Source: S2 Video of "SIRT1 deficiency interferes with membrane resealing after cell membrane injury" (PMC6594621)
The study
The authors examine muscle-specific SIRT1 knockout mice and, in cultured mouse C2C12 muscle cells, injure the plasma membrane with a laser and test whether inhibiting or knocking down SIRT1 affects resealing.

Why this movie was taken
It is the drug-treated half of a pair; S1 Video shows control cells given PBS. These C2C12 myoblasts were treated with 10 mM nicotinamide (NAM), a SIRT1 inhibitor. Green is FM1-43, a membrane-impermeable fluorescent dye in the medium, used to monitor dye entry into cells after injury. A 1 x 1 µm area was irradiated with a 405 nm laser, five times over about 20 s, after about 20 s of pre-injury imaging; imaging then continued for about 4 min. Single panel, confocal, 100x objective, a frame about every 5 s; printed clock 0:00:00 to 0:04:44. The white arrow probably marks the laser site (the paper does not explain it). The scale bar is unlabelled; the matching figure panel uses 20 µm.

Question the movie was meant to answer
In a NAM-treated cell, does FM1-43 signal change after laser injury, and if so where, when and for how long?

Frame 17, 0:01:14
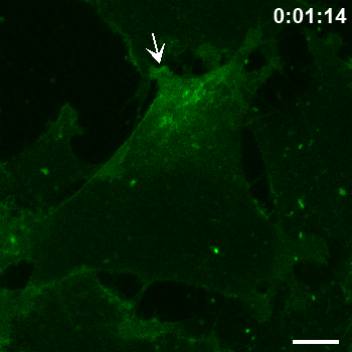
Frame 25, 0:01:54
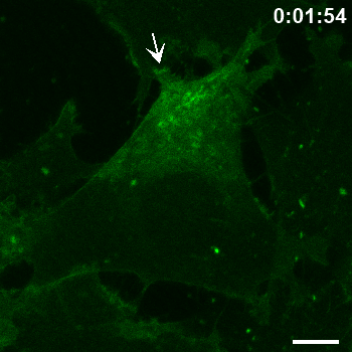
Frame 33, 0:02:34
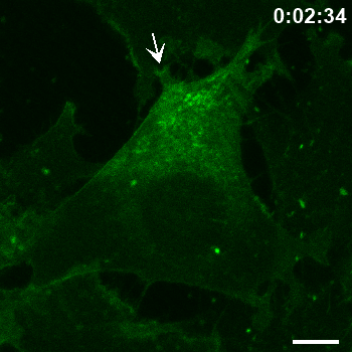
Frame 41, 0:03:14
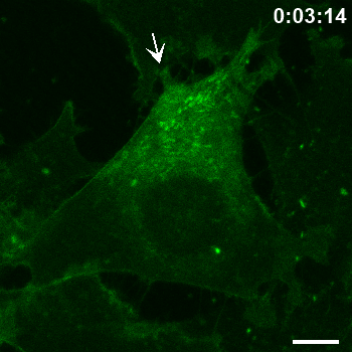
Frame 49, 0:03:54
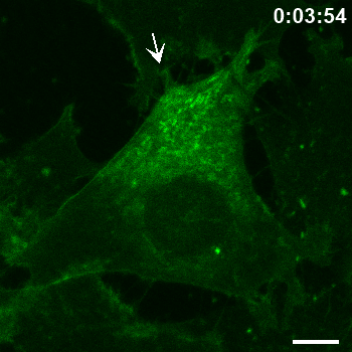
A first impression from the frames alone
Dye-lit organelles look like long streaks, then beads, then short rods, which could be wound-triggered organelle fragmentation. Seen: at 0:59-1:04 the first lit elements are long streaks, roughly parallel to the upper margin and pointing toward the upper-right process. By about 2:34-3:14 the same area holds shorter, beaded or blob-like elements. By 3:54-4:44 it holds many separate short rods, some again aligned with the margin. Established: calcium entry can drive mitochondrial fission or swelling, and other work links mitochondrial fragmentation near wounds to repair. Inference: the change may be organelle remodelling in a cell that is repairing poorly, not just progressive staining. The notes describe the elements but not a sequence of shapes. Focus drift, or neighbouring organelles filling in, could mimic it.

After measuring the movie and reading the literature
Dye-lit threads near a wound become beads
In one patch of one laser-wounded muscle cell, thread-like structures lit by entering dye turned into shorter beads within about two minutes, and in a second cell one thread shortened and became round, but what the threads are and why they change was not tested.

The tests that would decide this, an organelle marker, a z-stack, calcium removal and a dye-loaded uninjured cell, cannot be made from these movies. The mechanism is therefore untested, and what follows rests on one patch in one cell and one rod in another.

In the NAM-treated cell, dye entering at the wound first picks out long oblique threads between margin and nucleus. In that patch, area-weighted element length falls from 17.5 to 9.6 px between frames 13-19 and 28-36, while elements double from four to eight. Added noise does not reproduce this. The first step, streaks to beads, is seen. The second, beads to rods, is seen only as a partial return of longer shapes: length rises again to 13.8 px. The result also depends on how elements are weighed: at the lowest cutoff the median length goes up and the fall is not steady.

Debris and neighbouring cells stay in focus, but the injured cell retracts, so tilt or local focus change within it remains the main rival.

In the high-power NAM movie, S4, one thin rod about 9-10 px wide widens to 20 px and loses its elongation between frames 27 and 35, then narrows to 15-18 px. This looks like a thread shortening and rounding rather than being cut. Several things count against leaning on it: some length fits hit their limit, the fitted centre jumps, a separate tracking method failed, the nuclear edge softens at the same time, and the window as a whole shows no rounding. Control cells also show round bodies, so nothing ties the change to NAM or SIRT1.

Pre-existing mitochondria or ER rounding up or breaking is still the likeliest account, at about even odds. The nearest known result is ER fragmentation beside laser wounds in human myoblasts, greater when repair is poor (PMC6639303). Wounds fragment mitochondria in worm skin (PMC7044169), and depolarised mitochondria shorten into ring-like spheroids (PMC5762872). Mitochondrial fission in particular is not shown.

The source paper's Fig 3 plots dye intensity and membrane position and calls the round bodies vesicles; no thread-to-bead change was found there. What is left as new is small: a known kind of wound response may be visible through FM1-43 itself, and a few of the 'vesicles' might be reshaped organelles. Mitochondrial and ER markers in z-stacks, in PBS and NAM cells with and without calcium, would settle it.

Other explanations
1. Tubules moving, tilting or leaving focus in a retracting cell, no true remodelling: about 27%. For: the S2 patch moves more than debris; the S4 nuclear boundary moves 30 px and its edge gradient falls 0.031 -> 0.025, coinciding with the S4 change; elongated shapes partly return late in S2. Against: S2 debris and neighbours stay in focus; the S4 rod widens while staying distinct and neighbouring rings look sharp.
2. Progressive staining, neighbours filling in and background rising: about 15%. For: wound-zone mean rises 24 -> 106; median element length rises as count rises. Against: locally normalised contrast and the noise control; the S4 rod changes after already being lit.
3. Merging dye-lit endocytic or repair vesicles, the authors' reading, and as caveolar merging predicts (PMC3776555): about 8% for this streak-to-bead change. Against: elements start as long threads and become shorter.
Drp1-type mitochondrial fission, the reader's suggestion, is a subset of the best explanation and cannot be separated from ER vesiculation or fission-free rounding.

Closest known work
Nearest: PMC6639303 (opened, passages read). Laser injury of human myoblasts with an FM dye repair assay; marked ER fragments near the wound, more in repair-deficient ANO5 patient cells. Same: myoblast, focal laser wound, break-up of an organelle nearby. Differs: marked ER, ANO5, human. Left as new: only that a similar shape change can be glimpsed through FM1-43 itself in one NAM-treated C2C12 cell, with one rod in another.
PMC7044169 (opened): worm epidermal wounds fragment mitochondria, MIRO-1 and calcium dependent.
PMC5762872 (opened): CCCP makes tubular mitochondria shorten into ring-like spheroids without fission; no wound.
PMC9712903 (review, opened): cites Horn 2020 for Drp1-dependent mitochondrial fragmentation after focal membrane injury; that primary paper was not opened.
PMC3776555 (opened): merging caveolar vesicles after wounding.
PMC9468153 (follow-up on SIRT1 and resealing by membrane cytoskeleton, opened): passages found mention vesicles only.

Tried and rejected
S4 window-wide segmentation and blob size: no population rounding. Threshold tracking of the S4 rod merged it with neighbours and was discarded, replaced by a Gaussian fit with its own limits. Scale of 0.43 um/px from assuming a 20 um movie bar rejected against Fig 3b. S10 saturated at display gain; S1 too dim inside. No shape measurement was made in S3, S6 or uninjured cells.

